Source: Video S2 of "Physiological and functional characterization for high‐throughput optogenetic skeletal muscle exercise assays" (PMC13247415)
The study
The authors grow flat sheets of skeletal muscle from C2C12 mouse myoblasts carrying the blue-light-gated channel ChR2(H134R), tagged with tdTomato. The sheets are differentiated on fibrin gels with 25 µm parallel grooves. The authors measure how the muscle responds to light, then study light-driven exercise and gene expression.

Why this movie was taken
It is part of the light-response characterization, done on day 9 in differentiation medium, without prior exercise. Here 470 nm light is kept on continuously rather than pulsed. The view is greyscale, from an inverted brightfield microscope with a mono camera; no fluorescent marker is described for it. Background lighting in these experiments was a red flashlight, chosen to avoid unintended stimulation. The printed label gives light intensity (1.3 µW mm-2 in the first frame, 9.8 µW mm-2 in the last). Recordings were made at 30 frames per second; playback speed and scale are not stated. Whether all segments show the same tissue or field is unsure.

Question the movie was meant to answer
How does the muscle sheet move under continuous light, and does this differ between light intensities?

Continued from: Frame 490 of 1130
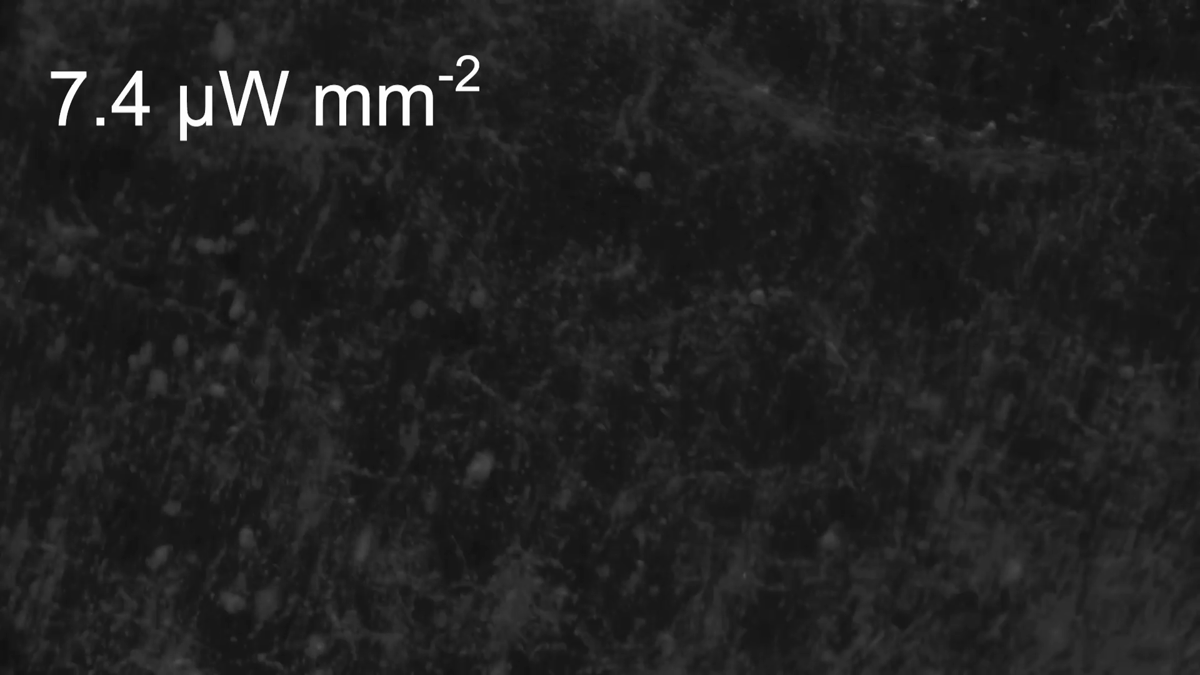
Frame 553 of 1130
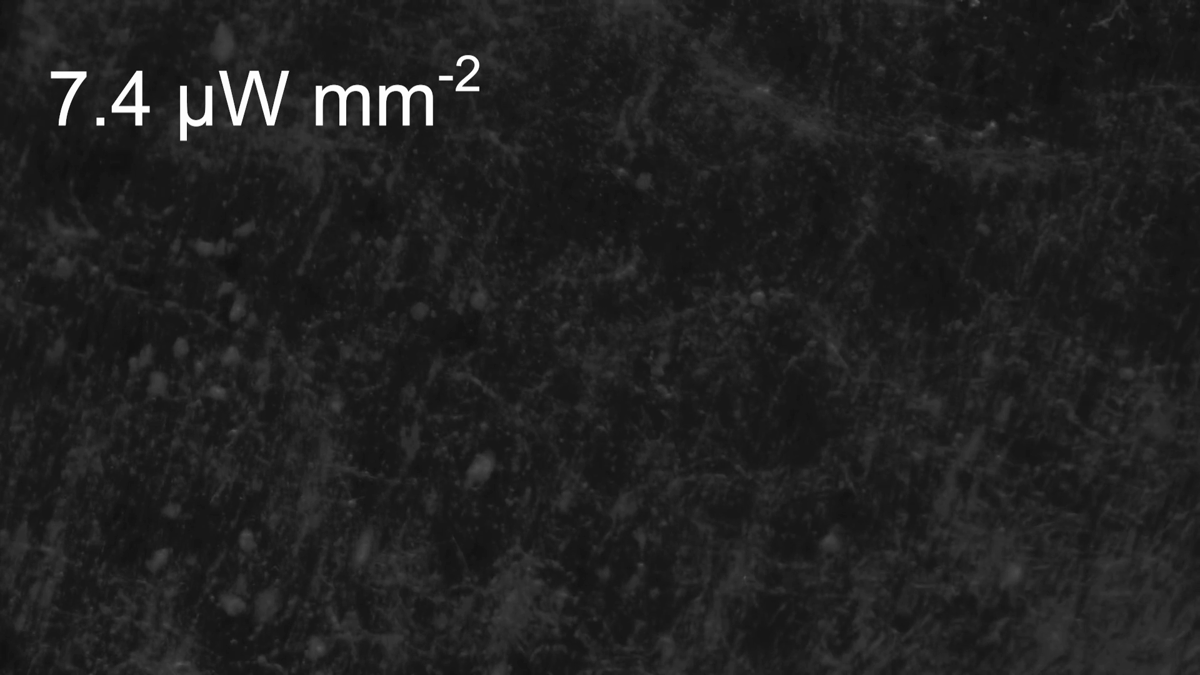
The muscle is quiet for most of this interval, then makes one clear twitch. After settling from a small displacement at frames 489 to 491, the bright bodies and strands hold their places until 541. They smear along the strand direction at 543, stand displaced together at 545 to 547, are mostly back at 549 and have nearly settled by 553. The smear is motion during the camera's exposure, since displaced positions follow it.

Most of the sheet moves the same way, the lower and lateral tissue most and the centre and the fibrous band at the upper edge about half to two thirds as far. Myotubes have therefore pulled roughly along their long axis and relaxed within about 10 frames, 0.3 s in real time, with calcium released and cleared again.

Brightness does not step and the bodies stay bright on dark, so blue light is probably off and this is a spontaneous twitch. Counting the pull that was ending at 489, twitches come at least 50 frames, or nearly 2 s, apart, slower than the dark beat of the first field.

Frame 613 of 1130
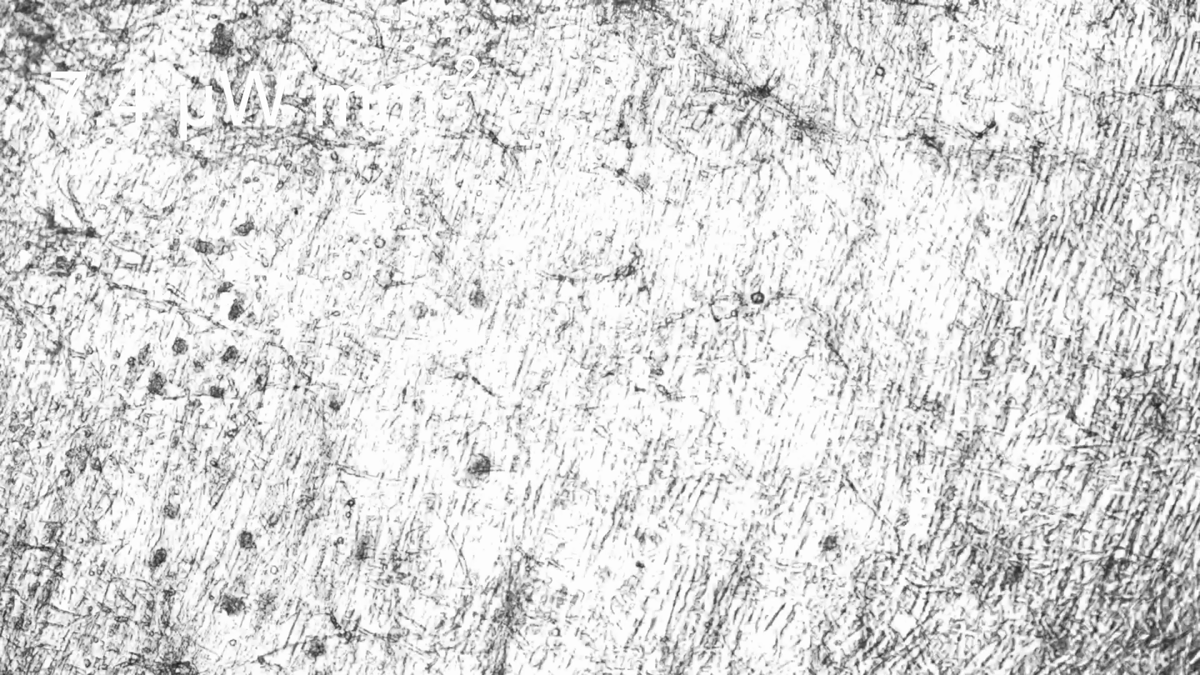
The sheet finishes relaxing and then, most likely, blue light comes on. The last traces of the twitch fade from frame 553 to 563; by 565 the view has saturated in one step, and it stays almost entirely white until about 611. When tissue reappears at 613, bodies that scattered light against a dark field are dark against a bright one, in the same places. A camera gain change would not reverse the contrast, and the companion recording of a blue pulse shows the same reversal. The twitch at 543 to 547 was therefore probably made in the dark.

Parallel ridges now cover much of the sheet, so the disorder seen at frame 490 was partly an effect of lighting.

At 613 the bodies and crossing strands lie at their dark resting positions. After nearly 50 frames of probable light, about 1.6 s in real time, the muscle is thus not held in a strong fused contraction. The first response fell in the unseen interval: myotubes may have twitched and relaxed, be between twitches, or be silent through subthreshold depolarisation or sodium-channel inactivation.

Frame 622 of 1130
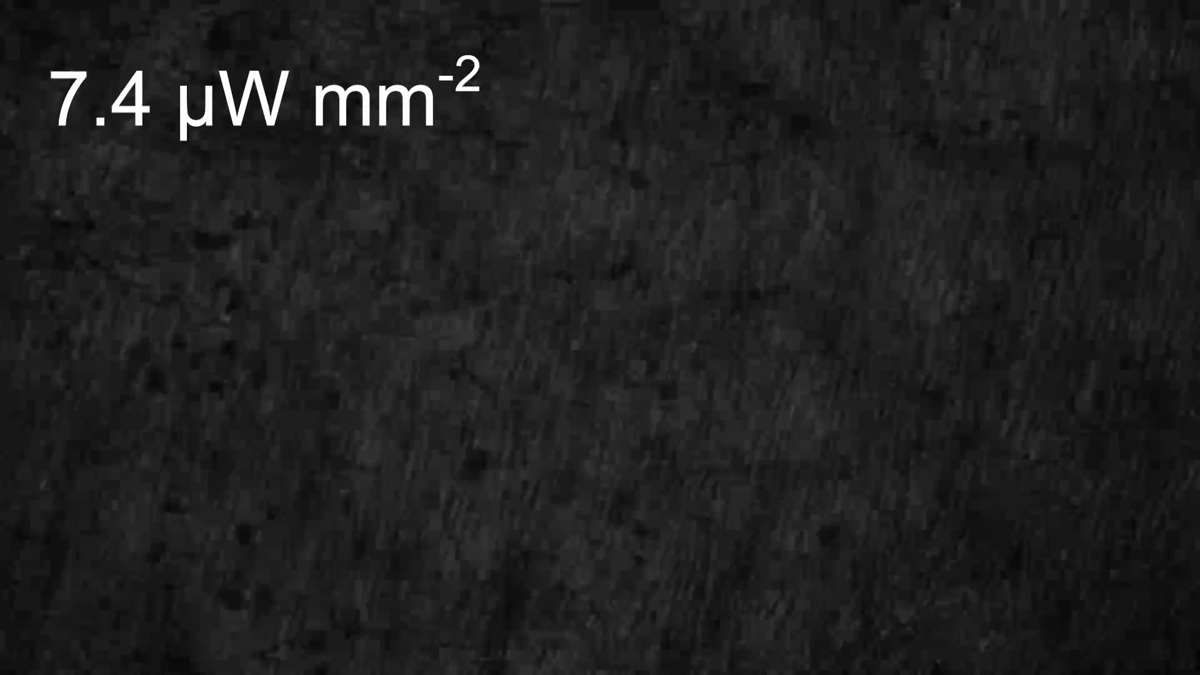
The myotubes contract under what is probably continuous 470 nm light. The sheet is at rest at frames 613 and 615, is pulled at 617, reaches its farthest at about 619 and is beginning to recoil at 621 to 622. The rounded bodies and strands shift together in the direction of the dark-phase twitch, and by a similar distance, so this is a full twitch and not a marginal movement. Compression in the dimming frames blurs the exact timing.

The bodies stay darker than their surroundings as brightness falls, so the camera is cutting its exposure and ChR2 should still be passing current. Contraction from a resting start some 50 frames after light onset suggests that steady current has not blocked spiking.

The same glare-then-dark sequence occurred in the weaker trial, so the dimming there probably was exposure adjustment too, and the faster twitching that followed was probably under blue light.

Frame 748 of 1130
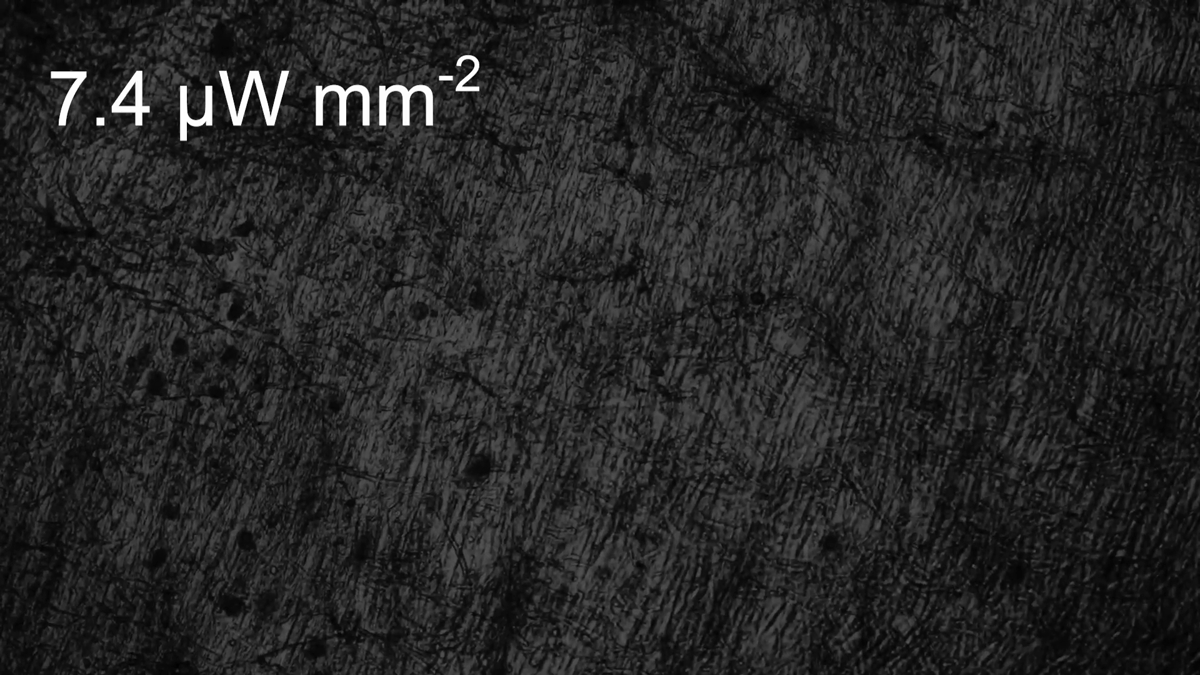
The muscle now fires in a sustained, fairly regular train under probable 470 nm light. Ten twitches follow one another, peaking near frames 631, 645, 655, 669, 681, 692, 706, 718, 729 and 743, 10 to 14 frames apart. That is about 2.4 per second if playback is real time, against intervals of at least 50 frames in this field before the light. Bodies and strands stay dark against a brighter background throughout, so the slow brightening is camera recovery.

The pulls are about as large as the twitch made in the dark, and much of the sheet moves together roughly along the ridges; the centre and the upper fibrous band move about two thirds as far as the lower and lateral tissue. The same myotubes are probably firing more often, not pulling much harder.

Once the view clears, the sheet comes back nearly to its dark resting position between most twitches, so little or no tension is held beneath them. Calcium is cleared within each cycle and the membrane keeps recovering. Steady ChR2 current, by returning the membrane to threshold several times a second, probably sets this pace.

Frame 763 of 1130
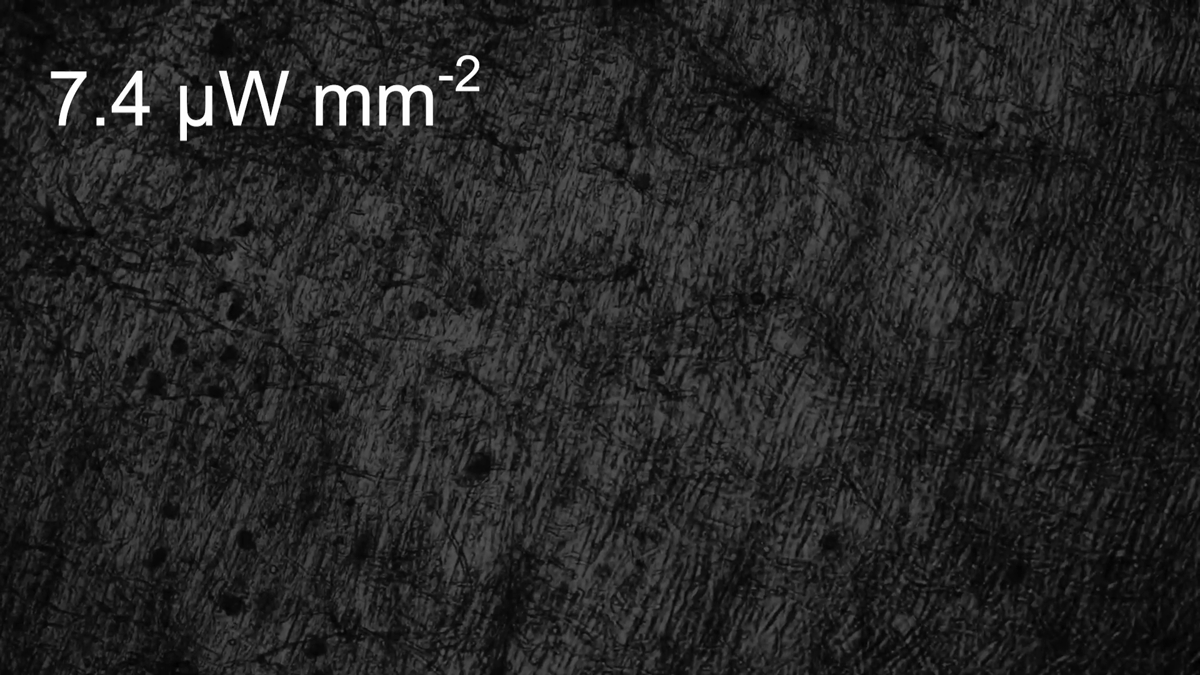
The myotubes make the next twitch of the train and relax. The sheet is at rest from about frame 749 to 751, begins to move at 753, is pulled farthest at 755 to 757 and is nearly home by 761 to 763. The peak falls about 13 frames after the one at 743, on the same beat as before.

The pull is similar in size to the others in this train and to the dark-phase twitch. Lower and lateral tissue moves most, the centre and the upper fibrous band about a quarter to a third less, so the contraction moves much of the sheet and not only the cluster of rounded bodies.

The whole event takes about 10 frames, 0.3 s in real time, so it looks like a single calcium release promptly cleared, not a summed contraction. Twitch duration is now close to the interval between twitches, leaving only a short rest before the next.

Brightness stays steady, so no light step triggered it. That fits a constant ChR2 current acting on cells that pace themselves, although the dark-phase twitch shows that this muscle can also fire without blue light.

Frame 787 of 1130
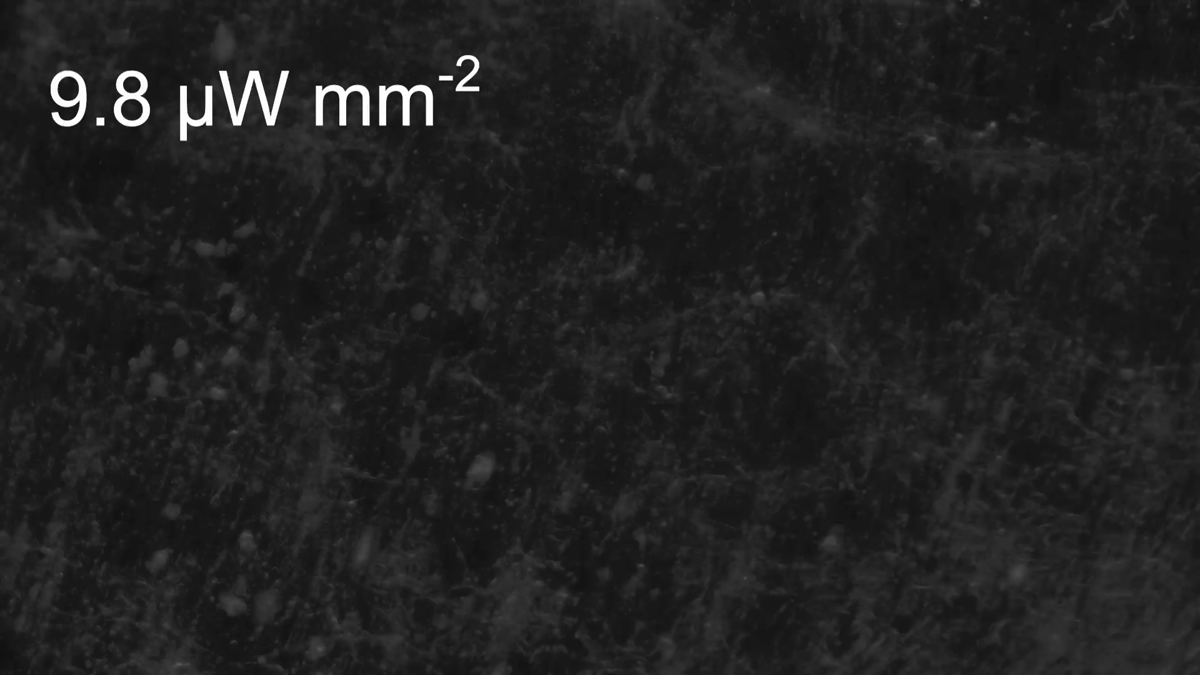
The same muscle sheet now enters the 9.8 µW mm⁻² trial at rest, probably before blue light comes on. The 7.4 trial ended in the middle of yet another pull, at frame 765, so its train of twitches had not stopped when the clip was cut.

At 787 the rounded bodies and the fibrous band at the upper edge lie where they did in the dark during the previous trial, and they scatter brightly against a dark field again. That repeat supports reading this look as red background lighting and the dark-on-bright look as 470 nm light. The matching positions also show that no lasting deformation from the earlier firing can be detected.

The dose is only about a third higher than 7.4, so ChR2 current should rise modestly. If this trial came second, the outcome may also depend on how far channels recovered in the dark; the pause between trials is not shown. Because it is the same tissue, this comparison is fairer than the one with 1.3 µW mm⁻².

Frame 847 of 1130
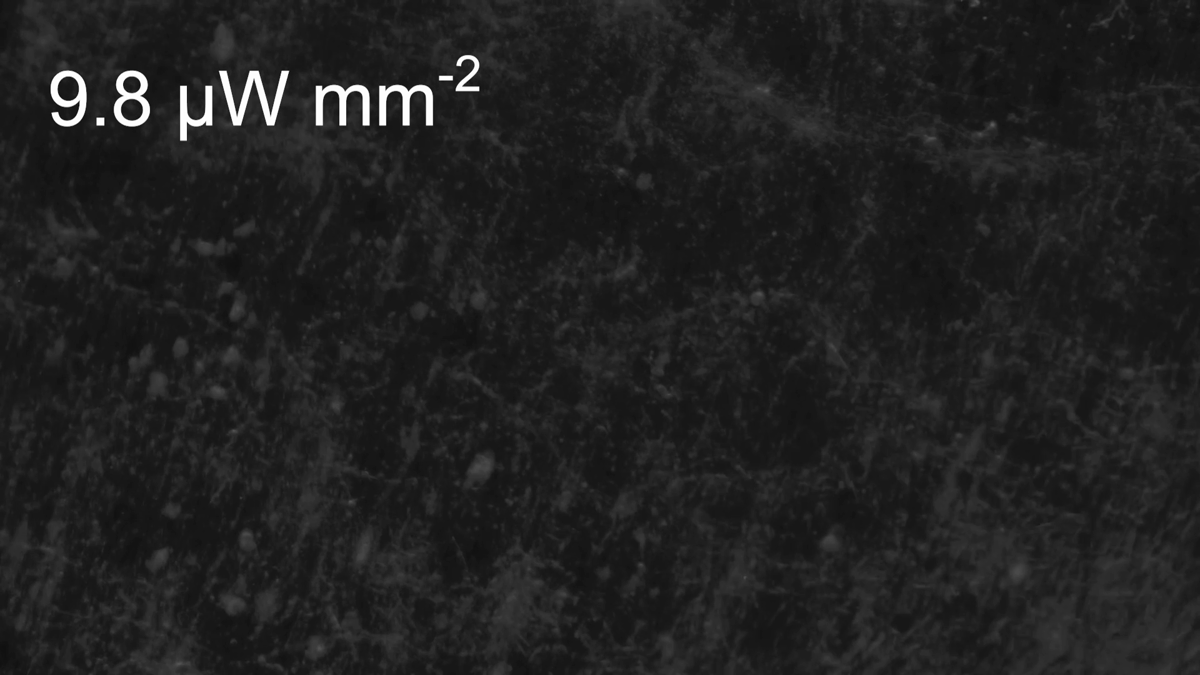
The muscle rests in the dark for most of this interval, then makes one spontaneous twitch. From frame 787 to 837 the rounded bodies, crossing strands and upper fibrous band do not move, about 1.7 s in real time. At 839 the tissue smears, at 841 to 843 it stands fully displaced, and by 847 it is almost home; the softness at 847 is the end of this recoil. The lower and lateral tissue moves farthest, with the centre and upper band moving less, the pattern of this field's earlier pulls.

The bodies remain bright on a dark field and the illumination does not step, so few ChR2 channels should be open. The myotube membrane probably reached threshold on its own, releasing calcium that was cleared within about 10 frames.

This is the second dark phase in which the same sheet fires alone. Dark firing here is sparse, though: a single twitch in two seconds. A dense train after the light comes on would therefore still point to ChR2, while one isolated twitch would not.

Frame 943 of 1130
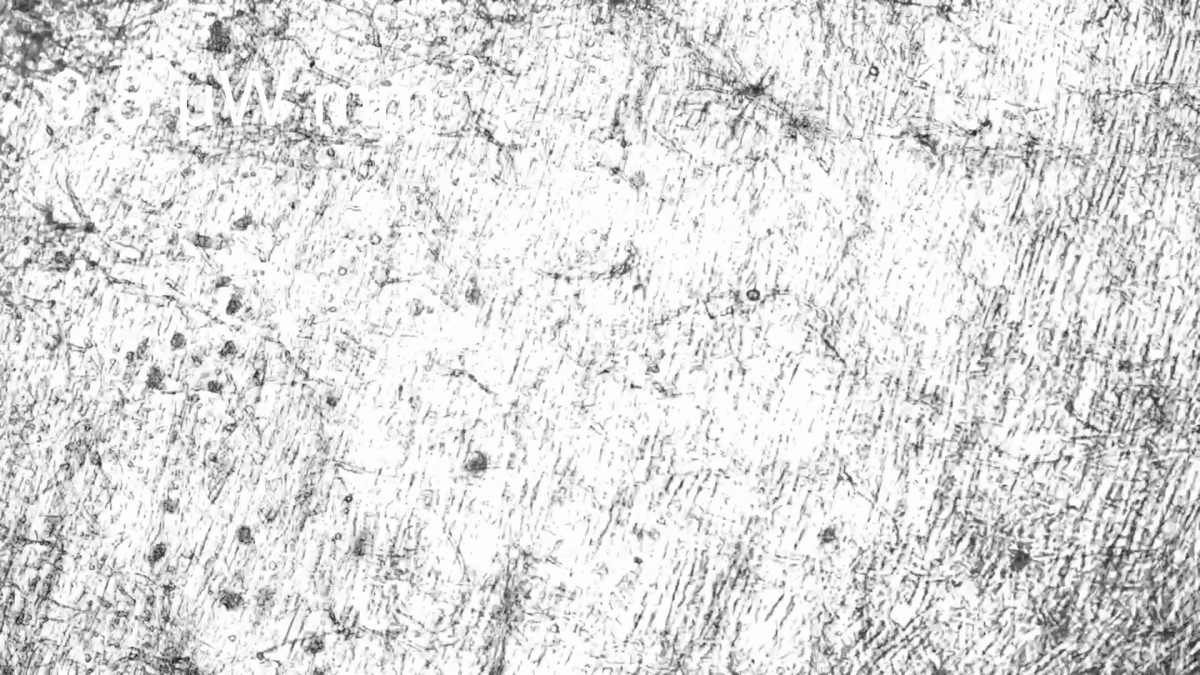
The muscle settles and then, most likely, 470 nm light comes on. The sheet completes its slow recoil after frame 847 and is at rest to 891; by 893 the view has saturated in one step. When tissue returns at about 941 to 943, bodies and strands have switched from bright-on-dark to dark-on-bright, as in the 7.4 trial, so ChR2 should now be carrying sustained current.

At 943 much of the sheet is displaced in the direction of its usual pull, with the lower tissue displaced farthest and the upper fibrous band less. Lighting direction alone should not shift regions unequally in the pattern of a twitch, so myotubes are probably caught in contraction or early recoil.

The first 45 to 50 frames of light, about 1.6 s in real time, are hidden, so neither the first response nor its delay can be read. One glimpse cannot tell a twitch from held tension; that depends on whether the bodies come back under the same lighting.

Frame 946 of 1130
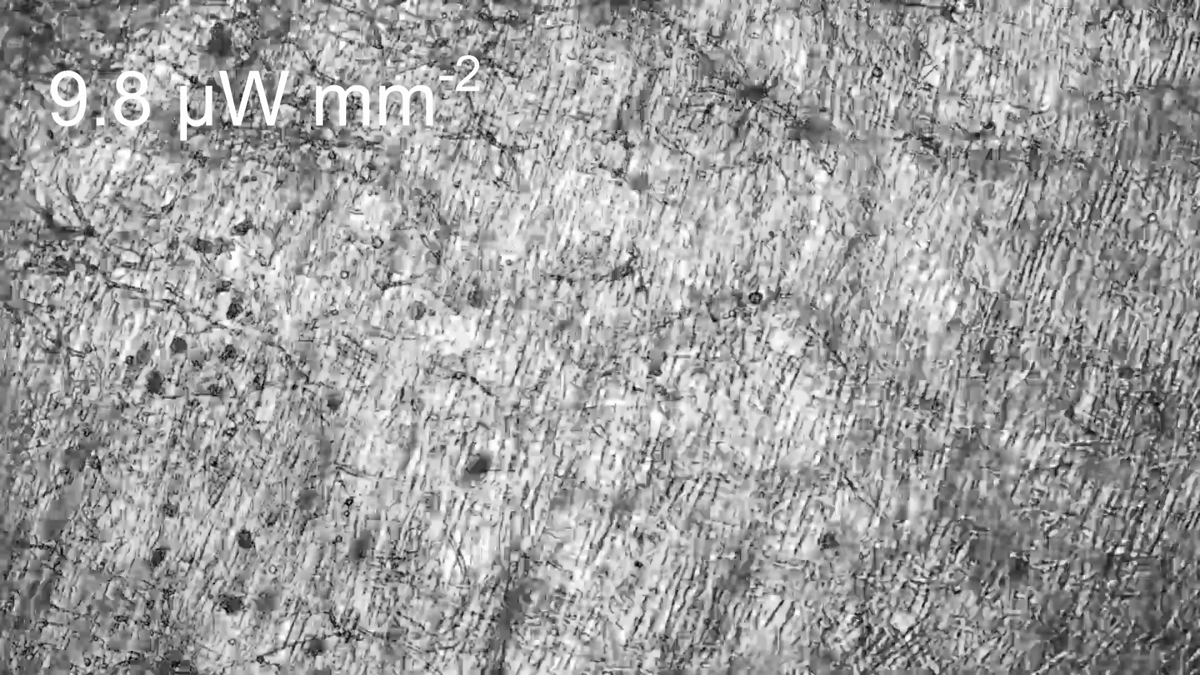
The myotubes relax, completing a twitch under probable 470 nm light. Rounded bodies, small rings and strands that were displaced at frame 943 recoil along the ridges and lie close to rest by 945. Lower bodies travel farthest and the tissue at the upper edge least, the same uneven pattern as in the earlier pulls, so this is gel and tissue springing back as calcium is cleared, not stage drift.

The return rules out a strong fused contraction being held from 943. By 946 the sheet has recoiled.

Bodies stay darker than their surroundings as the glare drops, so the camera has cut its exposure while ChR2 keeps passing current. Relaxation in a lit muscle suggests that the steady current is too weak to hold the calcium-release machinery on; the membrane probably repolarises, or the release channels close, between spikes.

